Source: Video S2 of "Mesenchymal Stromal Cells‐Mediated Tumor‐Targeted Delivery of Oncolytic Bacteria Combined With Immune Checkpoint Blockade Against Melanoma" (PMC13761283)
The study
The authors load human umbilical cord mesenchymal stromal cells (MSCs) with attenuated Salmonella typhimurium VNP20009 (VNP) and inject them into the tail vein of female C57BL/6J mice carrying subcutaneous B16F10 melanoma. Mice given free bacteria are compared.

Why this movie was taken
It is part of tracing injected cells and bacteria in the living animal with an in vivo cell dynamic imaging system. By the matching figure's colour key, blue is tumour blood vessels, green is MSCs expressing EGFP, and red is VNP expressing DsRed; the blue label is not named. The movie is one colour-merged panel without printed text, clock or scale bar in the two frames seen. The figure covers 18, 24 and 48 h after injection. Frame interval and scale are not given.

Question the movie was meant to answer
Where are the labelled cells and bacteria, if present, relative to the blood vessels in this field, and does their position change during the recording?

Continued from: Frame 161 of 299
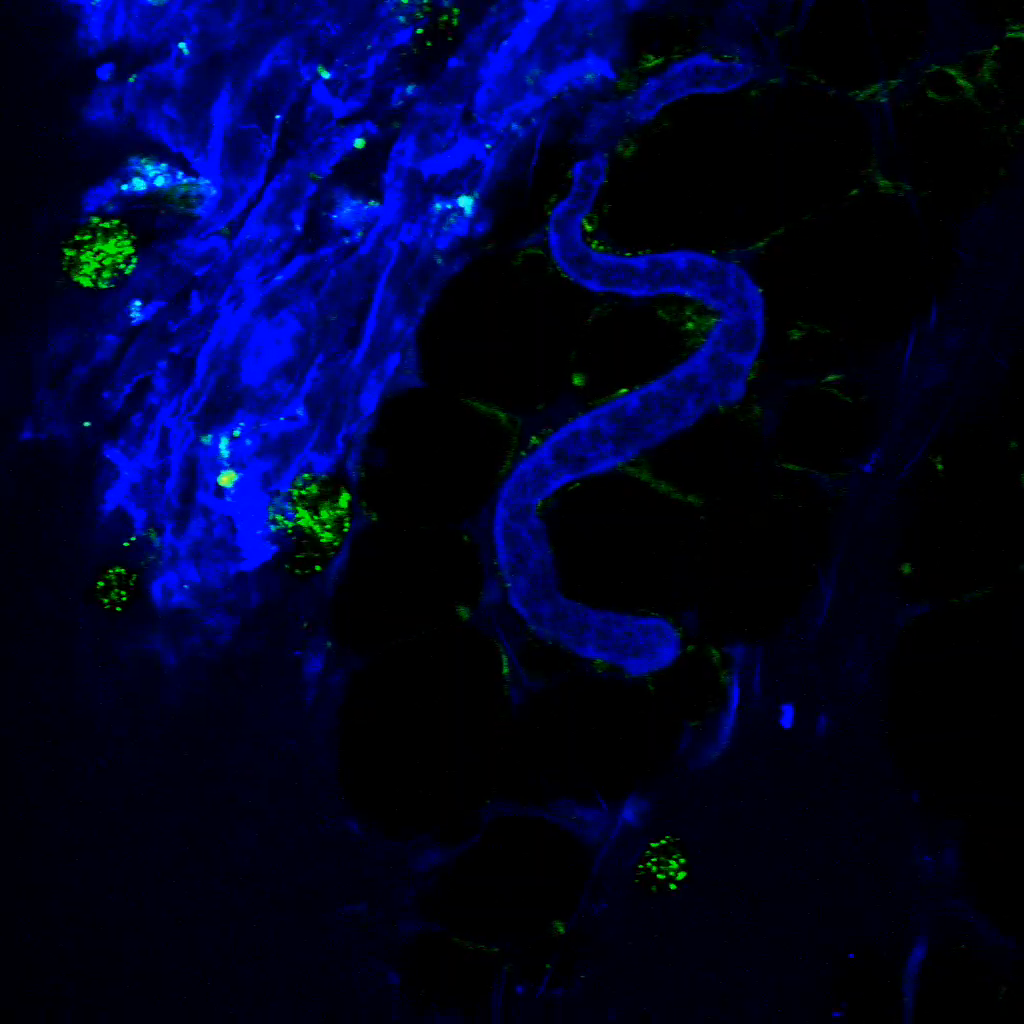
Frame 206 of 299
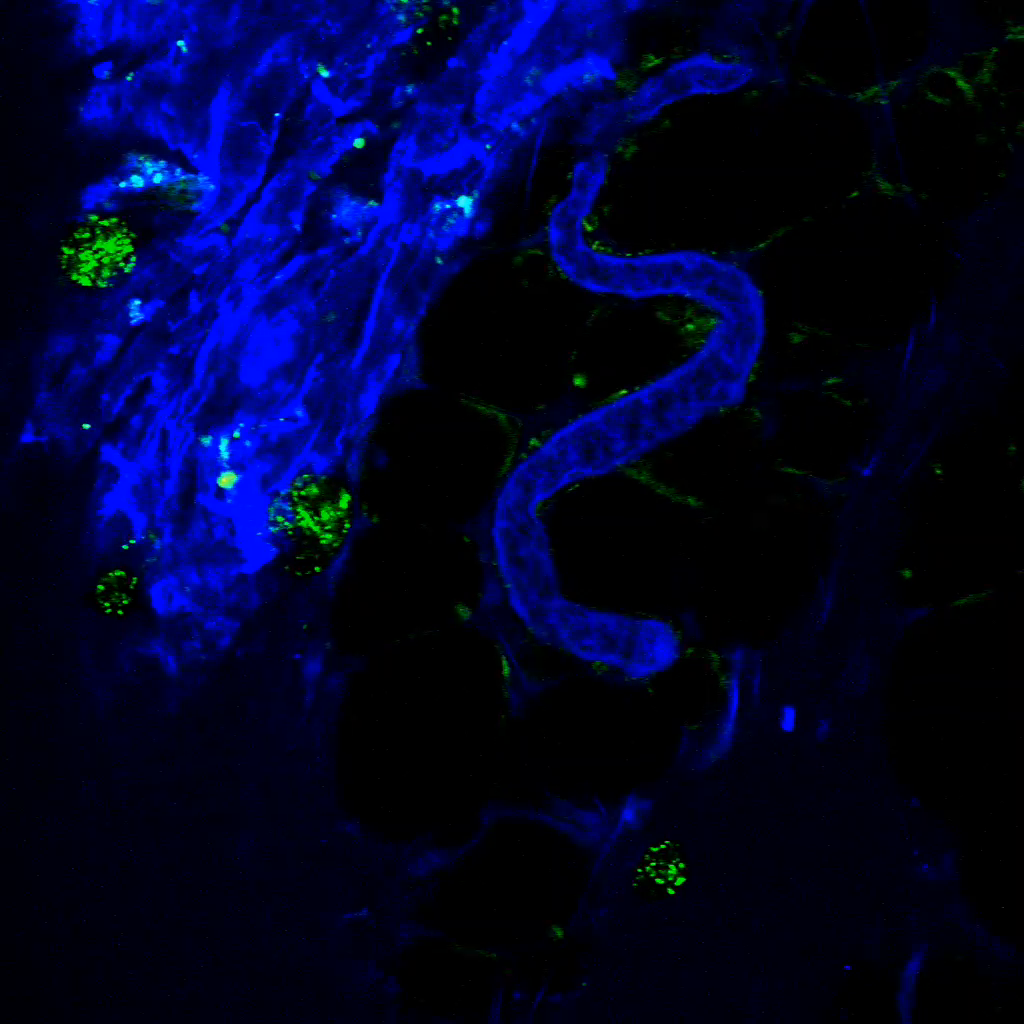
The breathing tissue goes through about five more cycles, and its resting position slowly creeps. Between jerks, the fibrous side now comes to rest further toward the jerk position than at my last note, by roughly a fifteenth of a large body's width, and fibres near its lower edge have come into the optical section. The punctate bodies and the mixed DsRed/EGFP-channel spot shift with their neighbours, so this looks like a slow change of posture, muscle tone or focal depth, not cell migration. The larger bodies keep almost the same granule pattern; the smallest shows a more altered one, probably because a different depth of it is in view. Fine EGFP-channel granules dotted along the venule's outer wall stay put, and may be autofluorescence in perivascular cells.

The venule is still perfused, with its blood-cell gaps advancing and no new tracer halo. If those gaps are single red cells, about 6 µm in mice, the lumen is about 30 µm wide and the largest bodies match or exceed it. That is larger than human umbilical cord MSCs in suspension, about 20 µm [PMC11606219], though other human MSCs have measured 20–50 µm [PMC7933415], and a laden macrophage remains possible. After intravenous injection, many MSCs lodge in small lung vessels [PMC7933415], so these bodies' identity still needs an independent marker.

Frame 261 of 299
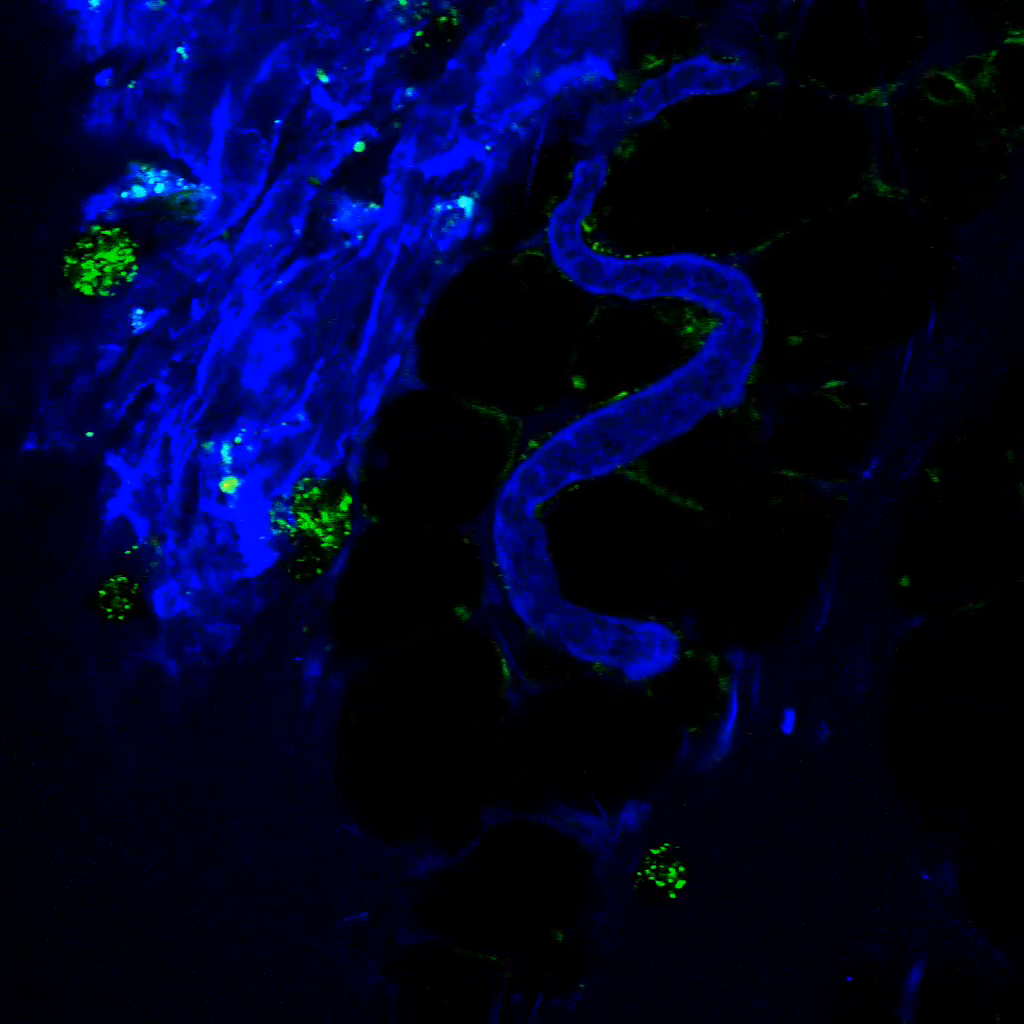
The tissue has gone through about six more breaths, while its slow creep reverses: between jerks, the fibrous side sinks back to about where it rested early in the movie. The lower position than at my last note is therefore a real change in resting level, not just another moment of the breath; that frame was close to rest, whereas this one has already begun a jerk. The fibres that had come into view at the zone's lower edge recede again. The punctate EGFP-channel bodies make this return together with the fibres, stay round and outside the vessel, and so show no migration of their own.

The mixed DsRed/EGFP-channel spot remains with the same granules. At every jerk its DsRed signal falls by about a third and recovers toward rest, while its EGFP-channel signal stays nearly constant and close to the brightest the display can show. A change of focal depth explains this better than bacterial growth. Because the brighter channel may be clipped, the changing balance cannot tell separate contents from one broadly autofluorescent granule.

The venule keeps its calibre and sharp edge. Its blood-cell gaps look fainter now, but they vary this much between neighbouring frames, and their pattern still advances toward the wider end, so perfusion continues.

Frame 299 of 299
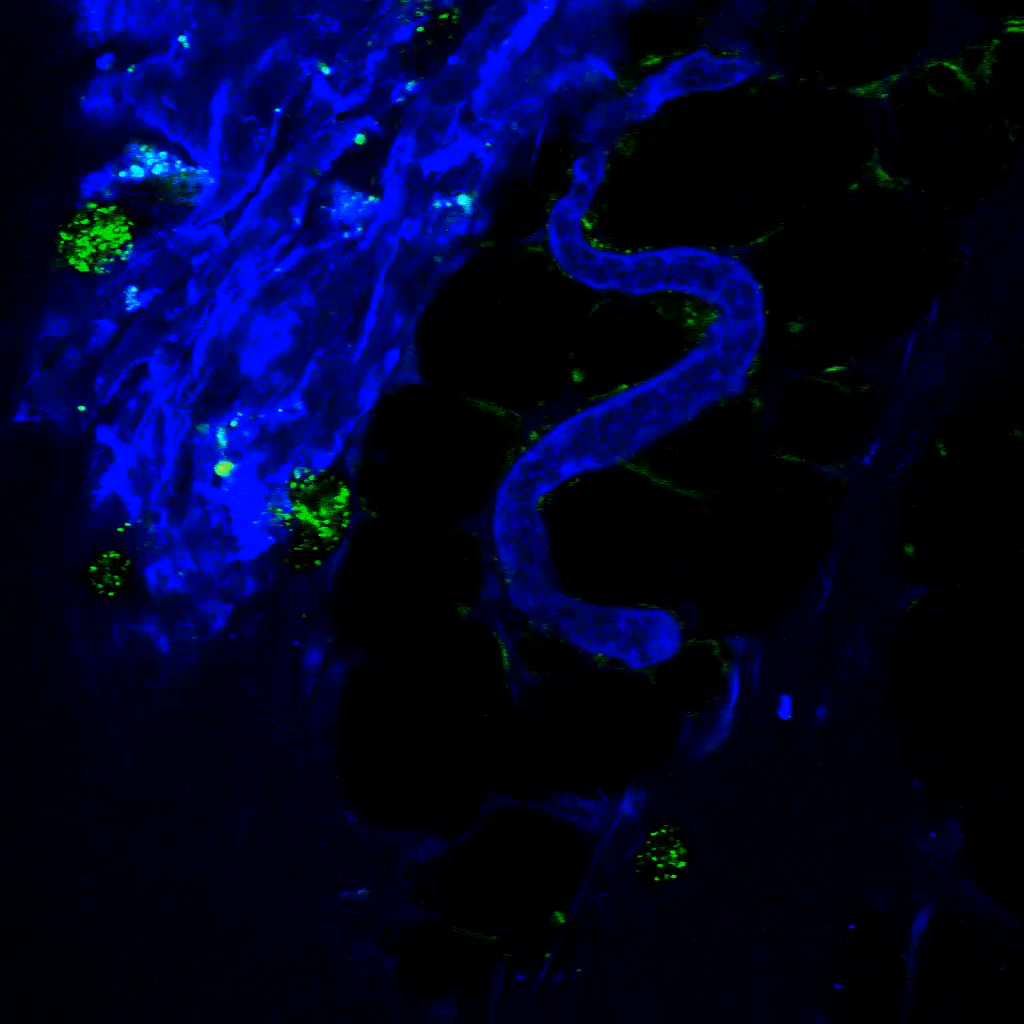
The tissue takes about four more breaths and ends with its cells close to where they began, apart from a small renewed creep of the resting level shared by fibres and bodies. The last frame catches a jerk, so the fibrous side is raised and the granule-poor pocket in the body beside the fat has reopened, just as one breath earlier. The punctate EGFP-channel bodies remain round, outside the venule and fixed among their neighbours. The venule keeps its calibre and sharp edge, and its blood-cell gaps are distinct again and still advance toward the wider end, so perfusion continues.

At nine frames per breath, the whole movie spans roughly 33 breaths, probably well under a minute. It therefore maps positions and shows flow, but is too short to test homing, exit from vessels or bacterial growth. The candidate MSCs lie in the tissue. The single mixed DsRed/EGFP-channel spot is the only candidate for carried VNP, and a weak one, since its EGFP-channel signal is the stronger throughout; no free bacterium is evident.

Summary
A perfused vessel, probably a host venule, winds between probable adipocytes beside a fibrous zone in living mouse tissue. Dark gaps in its vascular label, probably blood cells in plasma, travel from its narrow toward its wider end. Mid-stream they advance about one lumen width per frame throughout, while one larger gap slips along the wall more slowly at first and can be followed over frames 2–6. Calibre and sharp edge persist and no halo grows, so no rapid leakage is visible.

The punctate EGFP-channel bodies, candidate MSCs, lie outside this vessel. They stay rounded and extend no protrusions. Repeated tissue jerks, probably breaths, carry them along. The kymograph shows about 33 jerks, one every nine frames, with one body and its neighbouring matrix rising and returning together. Beneath this rhythm, the resting level creeps toward the jerk position until about frame 205, sinks back by about frame 258, and fibres and bodies share the creep. Focal depth changes too, which explains the granule-poor pocket opening at jerks such as frames 8 and 299.

A single spot with mixed DsRed- and EGFP-channel signal, the latter stronger, stays beside the same granules. At one to four breaths per second, a range reported for anaesthetised mice [PMC8493718], the movie would last roughly 8–35 seconds, too brief to judge slow migration or bacterial growth.

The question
The movie answers partly. It maps the labelled bodies clearly: candidate MSCs sit at the fibrous edges and beyond the fat, outside the vessel (frames 1, 58, 206 and 299). None is recognisable in its lumen in the frames examined. Bacteria are doubtful: the mixed-signal spot in the fibrous zone is the only candidate, and no DsRed-dominant body was found in frames 3, 150 or 299, whereas the paper's two other in vivo movies each show dozens or more. Positions do change, by breath and by slow creep, but reversibly and together with the tissue (frames 8, 58, 206 and 261, and the kymograph), so no independent migration is visible. The movie cannot show how these bodies arrived, confirm that they are MSCs, or place them inside the tumour. The treatment group and time point are also unknown.

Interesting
1. The large bodies hold persistent bright puncta with little diffuse signal. Punctate EGFP-channel bodies also occur in one of the other in vivo movies but not in the other, which shows DsRed bodies alone. That would fit an injected-cell label if the latter mouse received free bacteria, but the groups are not stated and tissue or settings may differ. They could still be MSCs with EGFP in vesicles, macrophages that engulfed MSC material, or autofluorescent granular host cells such as mast cells. Uninjected controls, emission spectra and staining for human nuclear antigen, F4/80 and tryptase would separate them.

2. The venule confines its label, yet the neighbouring fibres are bright in that channel. This could mean earlier leakage elsewhere, or collagen second-harmonic signal if two-photon excitation was used. The pattern is clear; its cause is not. Imaging before tracer injection, then following fibre signal afterwards, would distinguish them.

3. The mixed-signal spot loses about a third of its DsRed signal at each breath while its EGFP-channel signal stays near the display ceiling, so depth and clipping can explain the changing balance. An EGFP-dominated mixed spot also sits beside a tracer-laden cell in another in vivo movie, among many DsRed-dominant bodies that it does not resemble. This makes an autofluorescent or ingested granule at least as likely as VNP; confidence is moderate. Breath-gated, unsaturated depth stacks, followed by anti-Salmonella staining, would test it.

